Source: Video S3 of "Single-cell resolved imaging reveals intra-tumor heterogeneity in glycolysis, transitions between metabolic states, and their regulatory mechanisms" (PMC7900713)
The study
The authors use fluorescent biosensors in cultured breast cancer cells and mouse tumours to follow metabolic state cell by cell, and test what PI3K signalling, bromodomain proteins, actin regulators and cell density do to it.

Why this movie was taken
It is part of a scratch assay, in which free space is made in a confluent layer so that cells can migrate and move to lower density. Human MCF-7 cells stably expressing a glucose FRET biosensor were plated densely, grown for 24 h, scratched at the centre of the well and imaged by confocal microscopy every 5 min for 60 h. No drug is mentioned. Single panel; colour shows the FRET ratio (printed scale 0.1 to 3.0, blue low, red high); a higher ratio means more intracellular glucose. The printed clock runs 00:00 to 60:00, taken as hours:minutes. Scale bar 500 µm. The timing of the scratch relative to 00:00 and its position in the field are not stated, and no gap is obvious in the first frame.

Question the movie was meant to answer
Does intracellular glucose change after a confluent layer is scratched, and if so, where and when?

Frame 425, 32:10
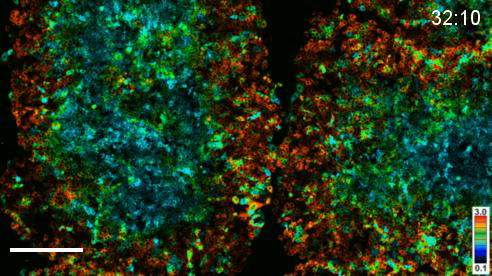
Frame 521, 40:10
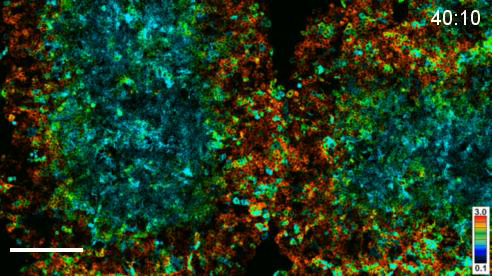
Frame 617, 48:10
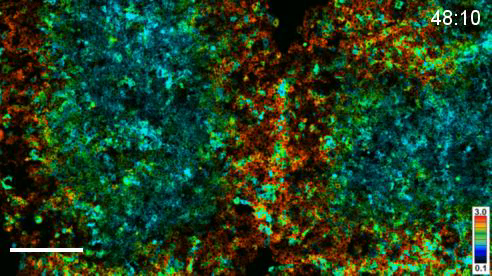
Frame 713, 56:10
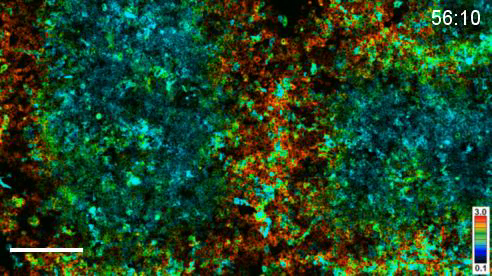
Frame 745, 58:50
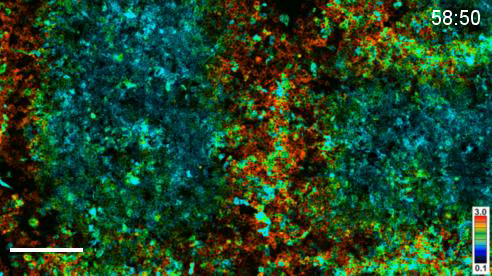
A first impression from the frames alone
High glucose outlasts wound closure by more than a day. Seen: the facing fronts touch at about 31 h, yet the shared band is still mostly high at 60 h. The upper-right junction, in contact from about 12 h, becomes mostly mid-to-low by about 48 h. Inference: the high state may persist like hysteresis, through slow turnover of transporters, remembered spreading, or the time cells need to proliferate back to core density. Restored contact alone does not reset glucose. Position and local geometry differ between junctions, so time since contact is only a candidate cause.

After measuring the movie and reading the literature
Healed scratch keeps high glucose for a day
In this one scratch movie, cells along four healed junctions kept nearly all of their extra glucose signal 10 hours after the gap closed and most of it a day later, although the paper says it returns to baseline within 10 hours.

What cannot be settled comes first: nuclei are not resolvable in this file, so density and ratio cannot be compared cell by cell, and no second closure movie exists. The duration is measurable; its cause is not.

Cells at the edge of a scratched MCF-7 layer raise their intracellular glucose. The first reader noticed that the central seam stays high to the end. That is correct: 2.48 at 32 h and 2.26 at 60 h, against cores near 1.47.

The reader contrasted this with other junctions that fall sooner. I aligned every strip to its own closure. Ten hours after closure, 42 of 42 strips in four junctions keep at least half of their excess over core, with medians of 0.94 to 1.27. At 25 h, 30 of 32 do, with medians of 0.74 to 0.96. At 35 h, in the three older junctions, medians are about 0.6. So the contrast is largely age: the upper-right junction is 36-57 h past closure at the end of the movie, the seam 1-33 h. Only 7 of 18 seam strips were followed for 25 h. A falling core (1.83 to 1.47) inflates some ratios, strips are not independent, and two upper-right strips did fall below a quarter.

Age is not everything. The pooled correlation of remaining excess with age is -0.78, but within junctions it runs from -0.68 to +0.48.

Leftover gaps do not explain the signal: 408-544 um from free space, seam tissue reads 2.30-2.39 late in the movie, against 1.59 behind open fronts earlier. At matched brightness the seam remains above core, and in Video S4 the edge signal falls without glucose. Net flow in the seam is about 1 um/h or less. The collision line brightens and reads lower than its flanks, which fits crowding; that is inference.

The paper says the signal 'returns to baseline within 10 h' after cells cross the gap. Its kymographs fade over roughly 10-25 h by eye. Video S3, cited with the same figure, decays more slowly, and its gap is under half as wide, so it is probably another field. The paper's own data make slow decay plausible: the state lasts 40 h and one or two divisions, and sorted high cells take about three days to normalise.

My conclusion, for this movie only: contact does not reset glucose within 10 h, and most of the excess survives a day. Density alone or memory at equal density both remain open. Nearest work is the source itself; PMC7591531 and PMC13494834 show glycolytic fronts and mechanical memory, but not this. A nuclear marker imaged past 60 h would decide.

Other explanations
1. Density only, no memory (about 0.5; overlaps the best explanation). For: Fig. 2I-J; dark, loose patches at the seam at 60 h. Against: flank brightness at core level. Undecided.
2. Memory at equal density: heritable state or transporter turnover (about 0.2). For: Fig. 2C, 2D, 2H (sorted high cells differ from control on days 1-2, not day 3); excess far from free space. Against: density unmeasured; decay does occur.
3. Time since closure as the controlling variable (about 0.3 as a major factor). For: pooled end excess falls with age, rho -0.78, 47 strips. Against: strips are not independent; the pooled trend is mostly between junctions; within junctions rho is -0.38, -0.32, -0.68 and +0.48, only lower-right nominally significant; a check age bins are not monotonic (2.26, 1.94, 2.21, 2.14, 2.04, 1.71).
4. Leftover gaps hold the seam in an edge state (about 0.1). Against: a check.
5. Imaging artefact (about 0.05). Against: at matched brightness the seam is 2.0-2.3 and cores about 1.5 at 60 h; the high band follows slanted gap edges. For: frame 1 already varied from 1.86 to 2.23 across the field, about 2.2 where the seam later forms.

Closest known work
Nearest: PMC7900713 (source, opened). Same cells, sensor and assay; edge rise, post-closure return 'within 10 h', density control, state lasting 40 h and one or two divisions. What is left as new: in its own Video S3 the excess is nearly intact at +10 h in four junctions and mostly kept at +25 h.
PMC7591531 (opened, searched passages): MDCK fronts raise glucose uptake after a barrier is lifted, to 24 h, open front; nothing found there on fronts that have met.
PMC13494834 (opened, searched passages): MDCK growth depends on time-integrated pressure (mechanical memory); no glucose or wound closure readout found in those passages.
Abstract openings only: PMC11329154 (FAK/ERK after a transient drug), PMC13404738 (growth-driven gap closure).

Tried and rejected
My own first reading that time since contact is a poor predictor, and that the lower-left junction closed when the main seam did: withdrawn. Measured, lower-left strips closed at 15-37 h, four of seven by 18.5 h, and at matched age all junctions decay slowly. Texture and blob counts as a density proxy: did not separate spread fronts from core, so uninformative. Brightness as density: only suggestive. Dim-pixel artefact: not supported. Leftover gaps: not supported. Cell replacement by flow: small in the main seam; the method recovered a known shift. Fig. 7B as the kymograph of this field: gap widths do not match. Eight literature searches found no other glucose measurement after fronts meet.

